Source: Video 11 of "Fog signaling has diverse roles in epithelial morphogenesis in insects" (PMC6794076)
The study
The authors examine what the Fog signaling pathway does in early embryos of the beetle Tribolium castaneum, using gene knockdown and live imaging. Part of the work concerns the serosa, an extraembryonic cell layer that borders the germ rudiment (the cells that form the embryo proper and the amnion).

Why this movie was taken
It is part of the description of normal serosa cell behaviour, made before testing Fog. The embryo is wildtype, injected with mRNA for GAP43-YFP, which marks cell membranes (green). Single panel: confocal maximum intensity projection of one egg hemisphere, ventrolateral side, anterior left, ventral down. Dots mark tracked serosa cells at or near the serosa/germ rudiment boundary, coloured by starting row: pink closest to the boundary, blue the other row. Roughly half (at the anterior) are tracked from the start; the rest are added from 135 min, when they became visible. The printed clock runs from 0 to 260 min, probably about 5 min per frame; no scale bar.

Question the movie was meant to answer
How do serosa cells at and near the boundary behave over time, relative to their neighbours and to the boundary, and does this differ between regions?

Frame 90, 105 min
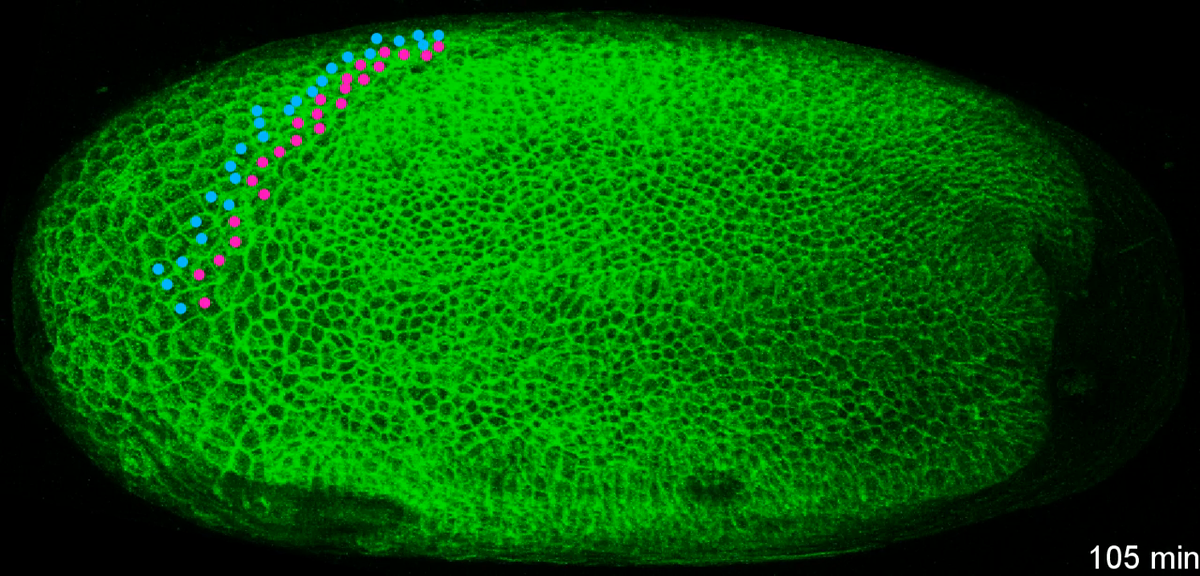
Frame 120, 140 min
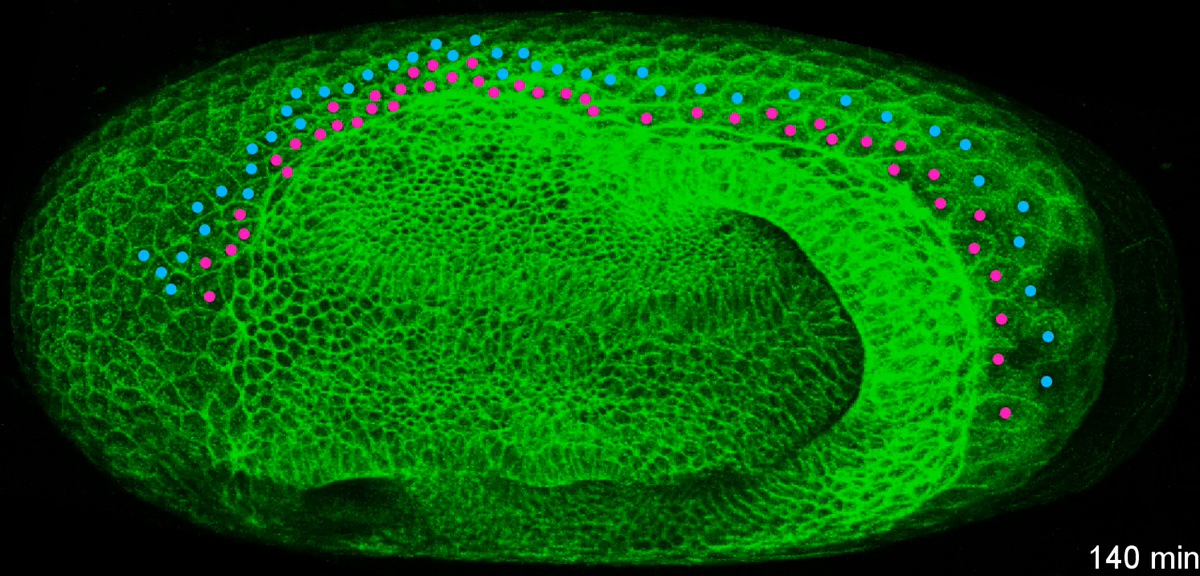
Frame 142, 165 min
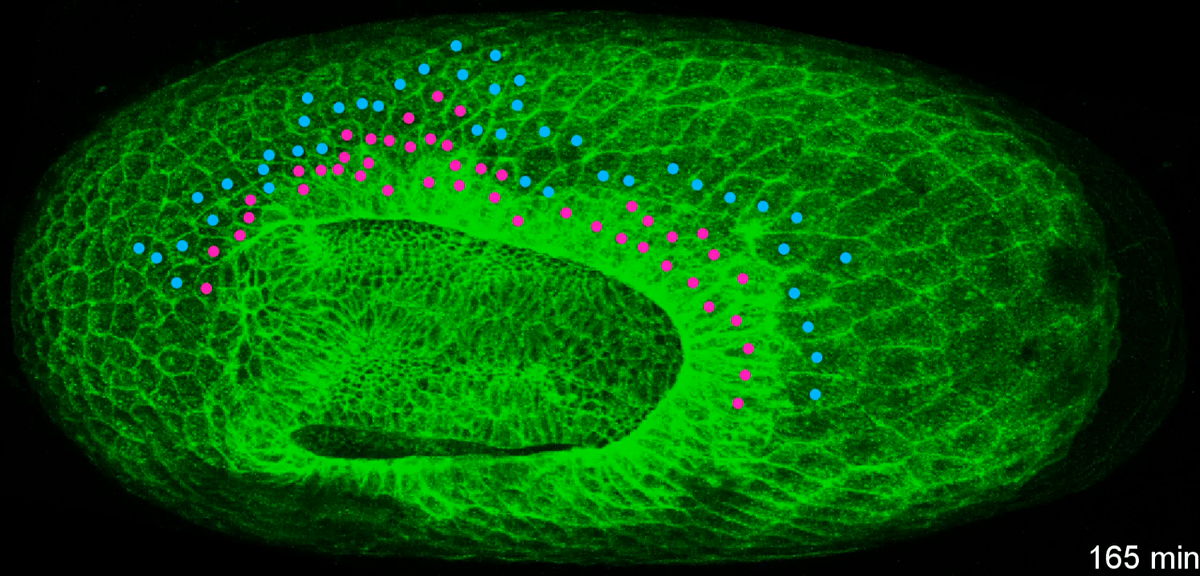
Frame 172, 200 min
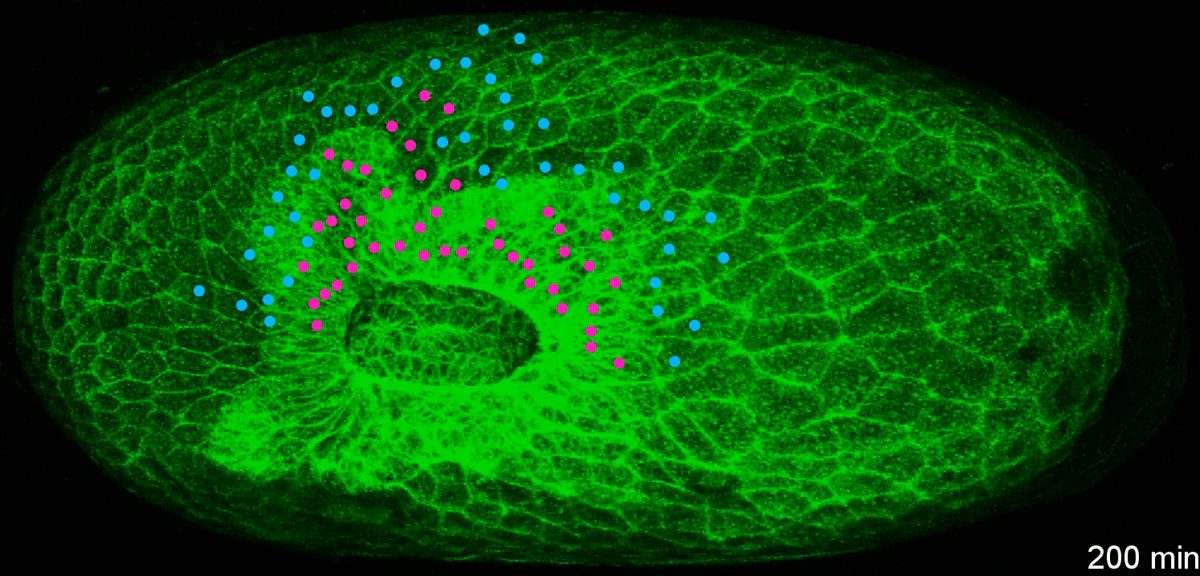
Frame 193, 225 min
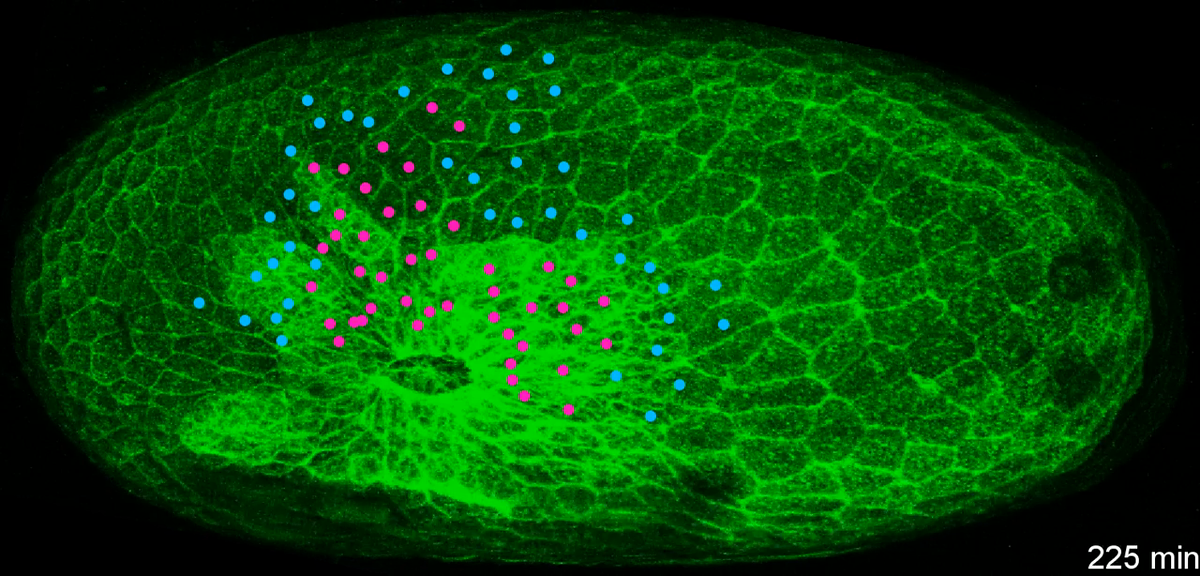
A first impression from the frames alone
Anterior boundary stays pinned for hours, creeps slightly backward, then releases abruptly. Seen: the most ventral anterior first-row cell stays almost fixed from 0 to about 185 min and drifts very slightly anteriorly after about 125 min, while the posterior fold crosses much of the egg. It then moves several cell diameters posteriorly between about 185 and 200 min and slows sharply. Cells one row farther anterior follow with less displacement. Inference: this looks like stick and release rather than steadily growing pull. Possible causes are detachment from the eggshell, rim tension crossing a threshold, or the start of an active head fold. Integrin-based anterior-ventral attachment is known from other Tribolium work, but attachment is not visible here.

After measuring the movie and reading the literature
Pinned front tissue edge suddenly lets go
In one beetle embryo, cells at the lower front edge of the protective outer layer stay almost still for three hours while the rear edge sweeps forward, then start sliding backward over the head within about five to fifteen minutes.

As the beetle embryo forms, the serosa spreads over it and closes a shrinking ventral window. The first reader saw the front edge of this window stay still for hours and then give way. What cannot be tested here comes first: no view shows contact with the shell, there is no attachment knockdown or cut, and 5-min sampling cannot tell a break from a fast smooth start.

The observation itself is real. The movie has 53 real time points, no gap in the clock and a stable shell. The most ventral first-row cell shifts only 14 px posteriorly in 185 min, with typical steps of 2.4 px, then moves 63, 46, 15 and 13 px. Of the 14 most ventral tracked dots, 12 jump sharply in the same interval and 9 of those were also still beforehand. But only 6 of 14, and 1 of 4 first-row cells, stayed within one cell spacing for the whole 185 min. The pinned stretch is thus a small corner. A neighbouring first-row cell speeds up from 175 min, so letting go spreads over 10-15 min. The earlier anterior creep is present but less than a cell.

The jump coincides with the first continuous rim in front of the head. Averaged over four cells at each end, the rear stops as the front starts. Two points limit this. The rear begins to slow one step before the main front jump. And the absence of a burst in total shortening holds only for the four-cell average; the most ventral cell alone gives a burst, as detachment would. I favour a held corner turned into free rim as the anterior fold forms, with anchor detachment as a close rival.

In other wildtype embryos a sharp local onset appears in 8 of 18 first-row cells in Video 10 and 6 of 9 in Video 13. There the motion is ventral, and the most ventral cells move little. Posterior release of the ventral end therefore repeats in 0 of 2 embryos, perhaps because of their more lateral views. Three further movies are too coarse.

The source paper cites an anterior attachment and describes window closure; in the passages and in Figures 8 and 9 I found no release or speed. The nearest paper I opened states the anteroventral attachment and its supposed role in one-way flow. Left as new is the timing of the switch, in one embryo. Münster 2019 and Benton 2013 could not be opened and may contain it. I score it as a new case of known behaviour.

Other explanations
1. Detachment of an integrin-based anchor as the trigger (about 33%). For: anterior anchoring is cited in the source paper; most ventral cell decays 63, 46, 15, 13 px like relaxation; single-cell shortening bursts. Against: no contact visible; neighbouring cell accelerates over 10-15 min; the ventral end barely moves in Videos 10 and 13. Untested.

2. Active head folding or rim contraction with no anchor (about 12%). For: timing of the rim; only 1 of 4 first-row cells truly pinned. Against: that cell's near-stillness for 185 min while the rear crosses the egg.

3. Whole-embryo roll or yolk pulsation (about 4%). Oscillation is real, and pulsatile, rotating germband movement is described for a later stage. Against: the front move is one-way, local and not reversed in Video 11. In Video 10 later motion does oscillate (20-36 px steps), so there the case is weaker.

4. Drift, missing frames or dot swaps (about 1%). Stable shell, regular clock, smooth motion elsewhere, direct viewing.

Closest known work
Nearest opened: PMC13569860 (passages read). It says anteroventral cells stay attached to the vitelline membrane, are thought to make tissue flow unidirectional, and that the serosa closes anterior-ventrally. Same anchor and direction. Left as new: the measured time and speed with which the front edge starts to move, in one embryo.
- PMC6794076 (source; passages): cites the anchor; no release found.
- PMC7645651 (Jain 2020; passages): window closure by an actomyosin cable, attachment as a possible force; no front release found.
- PMC6047830 (Benton 2018; passages): closure and pulsatile germband; no release found.
- Münster 2019 and Benton 2013 were not returned by searches, not read, and may already describe it.

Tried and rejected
Nearest-neighbour linking swapped dots at the jump; replaced by linking that follows local common motion, checked by eye for the most ventral cell. Block matching failed at the front at 185-190 min. Rejected: that the ventral end jumps in every wildtype embryo; that the whole anterior first row is pinned (1 of 4); that total shortening never bursts (true only for the 4-cell mean). Weak Tc-fog knockdown (Video 13): no clear single onset, but back-and-forth steps of about 30-50 px make it an unusable negative.

